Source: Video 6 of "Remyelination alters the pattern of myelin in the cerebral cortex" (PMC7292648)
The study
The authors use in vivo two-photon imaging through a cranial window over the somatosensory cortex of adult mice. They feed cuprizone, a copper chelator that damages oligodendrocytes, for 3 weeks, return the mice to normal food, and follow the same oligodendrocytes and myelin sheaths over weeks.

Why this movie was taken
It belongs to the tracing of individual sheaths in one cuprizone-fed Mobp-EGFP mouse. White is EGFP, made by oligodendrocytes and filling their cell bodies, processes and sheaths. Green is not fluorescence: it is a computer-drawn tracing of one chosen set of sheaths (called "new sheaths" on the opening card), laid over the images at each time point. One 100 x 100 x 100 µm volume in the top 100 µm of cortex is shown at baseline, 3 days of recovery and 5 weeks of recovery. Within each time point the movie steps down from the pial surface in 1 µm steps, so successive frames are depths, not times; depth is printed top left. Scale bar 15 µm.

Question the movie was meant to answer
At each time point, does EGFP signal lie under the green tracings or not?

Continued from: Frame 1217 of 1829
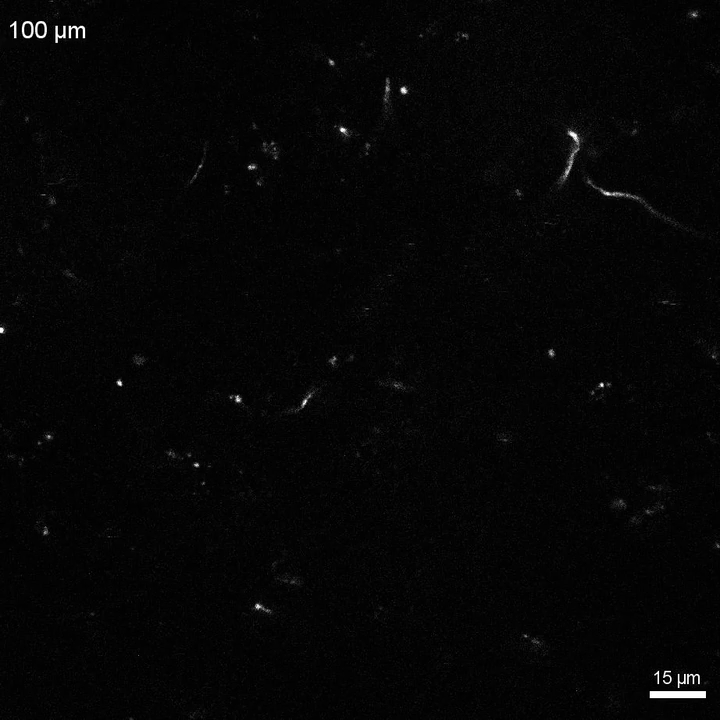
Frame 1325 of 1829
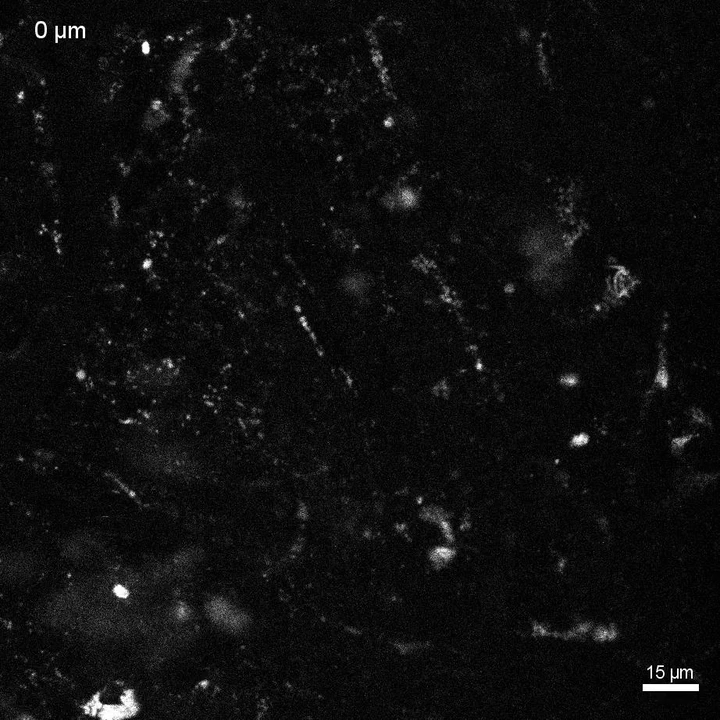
The cortex has now had 5 weeks on normal food, long enough in other work for surviving precursors to divide, differentiate and wrap axons. Whether they did so here cannot be read yet, because the stack has restarted at the pial surface, where even the uninjured tissue held almost no myelin. The sheath pieces seen at 100 µm have given way to meningeal tissue through the jump in depth and session.

No oligodendrocyte body with radiating processes lies in this plane. Broken rows of fine grains run through it, with ragged patches and a few compact bright bodies. These are probably meningeal or perivascular cells, such as macrophages loaded with autofluorescent granules. The rows lack the smooth, continuous outline of sheaths, although stored myelin debris cannot be excluded.

The broad lobed masses of the 3-day surface are not recognisable here. They may lie just out of this plane, so their absence does not show that debris was cleared. No tracing reaches this depth.

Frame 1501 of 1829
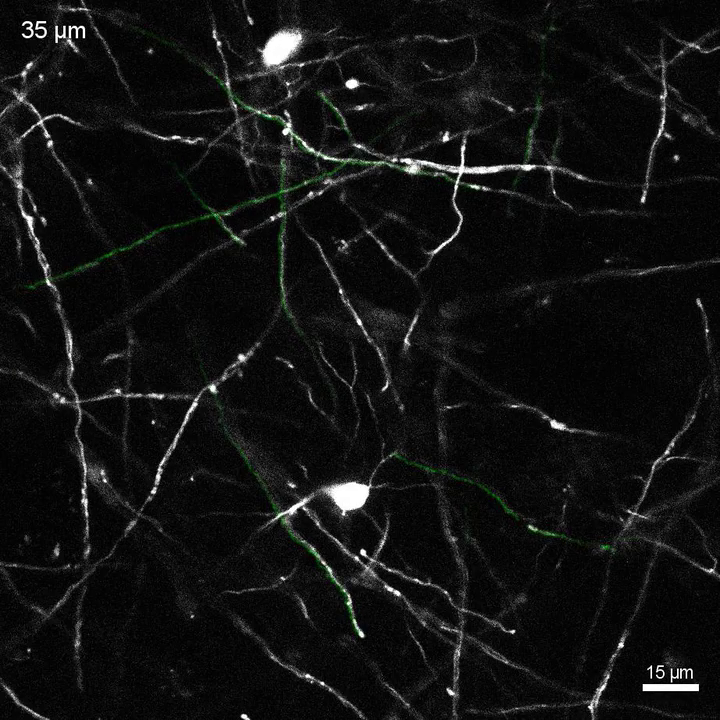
After 5 weeks on normal food, layer 1 has regained a dense myelin network, and the "new" sites are now largely occupied. From 12 µm down, EGFP lies beneath or tightly along many tracings, including the crossing pair and the lower one that lacked EGFP at 3 days. At 23 µm two steep tracings also follow beaded sheaths. These tracings reappear at nearly the same depth as before, so a shift between sessions is unlikely to explain the gain.

Two oligodendrocytes, sharp by 29 to 35 µm, send out full arbors. Neither place held a body at baseline or at 3 days, so both are newly added cells, probably made by surviving precursors, though their birth is not shown. One tracing passes just under the lower cell's process and then follows a bright sheath to a blunt end.

Since most of these sites looked bare at baseline, the new cells seem partly to be wrapping different axon stretches; in cortex after loss of single oligodendrocytes, new cells likewise added sheaths to previously bare axons (PMC7525521). The long oblique tracing belongs to this group: EGFP lies under it at 29 to 34 µm and thins by 35 µm as the sheath leaves the plane.

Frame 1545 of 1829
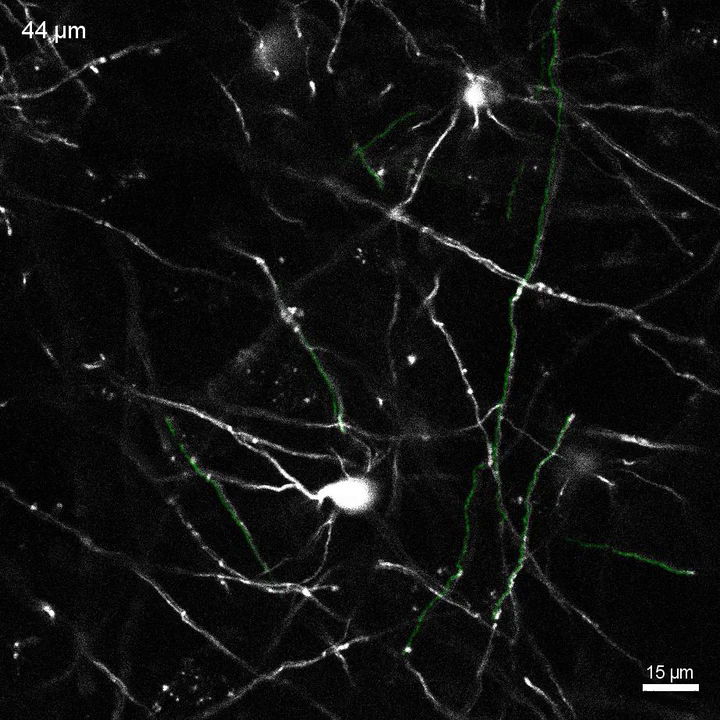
At 5 weeks of recovery, a third oligodendrocyte supports the network: its body comes into focus by 44 µm, while the uppermost cell fades with depth. It lies where the only full-arbor cell lay at 3 days, with processes leaving in the same directions, so that early replacement has survived and is still myelinating. One process runs from it to a bright junction on a long sheath, probably the link supplying that sheath. Beyond the junction the sheath shows paired bright edges, as expected if EGFP stays in its cytoplasmic rims and is excluded from compact myelin.

EGFP accompanies most tracings here. The long steep one carries it over much of its length at 42 to 44 µm, and others end at bright tips, which may be cytoplasm-filled paranodal loops. One tracing picks up where an untraced sheath reaches a bright swelling, suggesting neighbouring sheaths on one axon, although the node is unseen. The short one at the side carries a thinner, dimmer line that was absent in both earlier sessions, probably a slender sheath.

The lower cell's body is still large and bright at 44 µm. It lies far across the field from the 3-day cell, where no body was seen before, so it is a separate, newly added oligodendrocyte.

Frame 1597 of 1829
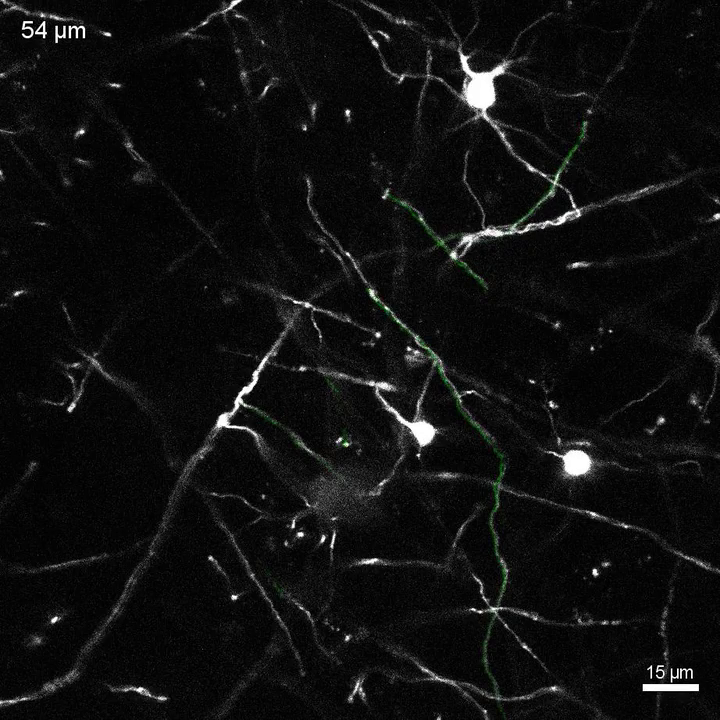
At 5 weeks of recovery, two more compact oligodendrocytes come into section by 51 to 54 µm, bringing the total to five. Their bodies are only about 7 to 8 µm wide here, but both send out processes, so they look like working cells. The central one sits within about 2 µm, side to side, of both the central baseline cell and the round body seen at 3 days, and its stout process leaves on the same side. It is therefore probably a damaged original that survived and regrew processes, though a new cell in the same spot cannot be excluded. Most cells at this stage are new in other work (PMC12784134). The side cell has no earlier counterpart. The large cell's body fades with depth, while a process from its side meets a long, broad sheath at a bright junction.

The clearest evidence is on the long tracing. At 51 to 54 µm EGFP accompanies much of it, and at 52 µm a fine process arches from the side cell to meet it. That is probably the link supplying this "new" sheath, which would make that cell its source, though a chance crossing is possible. An EGFP line also leads into the tracing's upper end, as a neighbouring sheath on the same axon might. The shorter tracing crossing near a sheath end carries EGFP too, dimmer in its far portion but clearly above the tissue beside it.

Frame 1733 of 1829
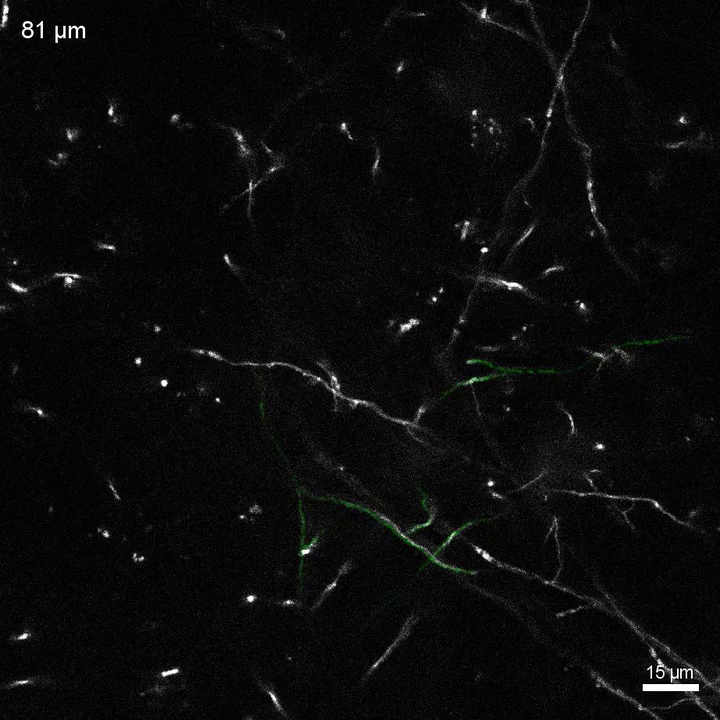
At 5 weeks of recovery, oligodendrocytes seated above this level supply much of the deeper myelin. No additional cell body comes into section from 54 to 81 µm, where several appeared at baseline, and the known somata fade in turn with depth, the side cell last. That cell's body widens to about 9 µm at 63 µm, and it sends fine processes up and down, and long sheaths persist past its soma. Five bodies against seven at baseline is too small a difference, in one small volume, to call replacement incomplete. In other work layer 1 regains its original oligodendrocyte density after this injury, and the lasting shortfall lies deeper in cortex (PMC8346564). What has changed is where the cells sit.

EGFP follows several tracings closely: a steep one beneath the central cell at 68 µm, a long one at 72 µm, and parts of the lower cluster at 76 to 81 µm. Where two lower sites held dim, beaded strands at 3 days, clearer sheaths now run. For the longer strand, which followed an old sheath's course, this probably means new wrapping at or beside a remnant rather than maturing of an early sheath. The forked tracing beside the side cell shows only partial EGFP, so its full length is uncertain.

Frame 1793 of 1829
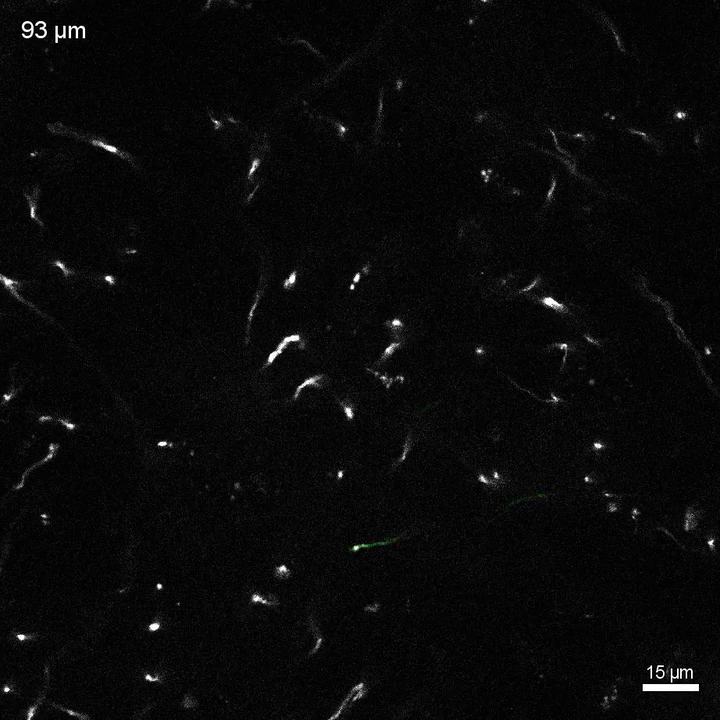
At 5 weeks of recovery, the deepest cortex seen here is being served by sheaths without any local cell body. No soma comes into section from 81 to 93 µm, where two oligodendrocytes were in section at baseline, and only the side cell's last glow fades away by about 87 µm. The old positions have not been refilled, but the sheaths here show that cells above, or outside the volume, reach this level, so the empty planes alone do not measure failed replacement. The long sheaths tilt out of plane, leaving short bright pieces, probably sheaths cut steeply.

EGFP still accompanies most of the remaining tracings. One ends at a bright swelling at 84 to 85 µm, where a thin, curved EGFP strand continues; this could be a neighbouring sheath on the same axon or the process feeding the "new" one. Another meets a long sheath near its lower end, with an untraced piece roughly in line beyond it. The last clear tracing finishes at a bright tip by 92 µm, probably a paranodal end or a steep downward turn.

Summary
Oligodendrocytes wrap chosen stretches of cortical axon in EGFP-filled sheaths, and this system lost much of its myelin and then rebuilt it partly in new places. At baseline (frames 105-605), seven cells maintained a patchy network from layer 1 to 100 µm, leaving much territory bare. At 3 days of recovery (frames 717-1217), one cell had a full arbor near 47-54 µm where none had been, so it is probably an early replacement. Two small round bodies remained, one at the central baseline cell's position, and no soma lay from 71 to 100 µm; most originals had probably died, although death was not watched. At 5 weeks (frames 1325-1793), five oligodendrocytes with processes and many long sheaths occupied the tissue: three newly added, the 3-day cell, and one matching the central baseline cell, probably a survivor. Somata no longer sat below about 63 µm, though sheaths did. The 5-week stack is blank below 93 µm. Steps within each stack are depths, not hours.

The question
Yes, for the set as a whole, though not for every tracing. At baseline EGFP covers about 5% of the traced length, the same as in tissue beside the tracings (frames 333-605); local partial overlaps occur at 64-67 µm (before frame 461) and 76-78 µm (before frame 537). At 3 days it covers 6% against 2% beside them, mainly on sheaths near the new cell at 40-54 µm (frame 1065). At 5 weeks it covers 41% against 8%, with gains in all 15 tracing groups (frames 1501-1793). Sheaths traced as lost in the same region (Video 5) do the opposite: 35%, 1%, then 7%, no more than nearby tissue. Thus most "new" sheaths occupy previously unmyelinated sites. Dim sheaths fall below this measure, and unlabelled axons leave their identity unproven.

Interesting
1. A new oligodendrocyte already supports "new" sheaths at 3 days, at the labelled peak of demyelination, and is still there at 5 weeks (frames 1065, 1545). Loss and replacement therefore overlap. I am confident that the cell was absent at baseline and persisted, but not of when it formed. Image every few days during cuprizone with a precursor lineage label.

2. The central baseline cell appears to shrink to a nearly process-free body at 3 days, then bears processes at 5 weeks (frames 405, 1065, 1597). It may be a survivor that regrew. Confidence is moderate, because a new cell could occupy the same spot. Label mature cells permanently before cuprizone, and trace its processes to sheaths.

3. Some traced sites begin where another EGFP strand ends, as at 24 µm on day 3 (frame 837). New sheaths may extend myelin beside existing segments. Confidence is low: alignment may be chance, and after single-cell ablation new sheaths on bare axons were mostly isolated (PMC7525521). Label axons and nodes (Caspr, ankyrin-G), and compare with randomly placed tracings.

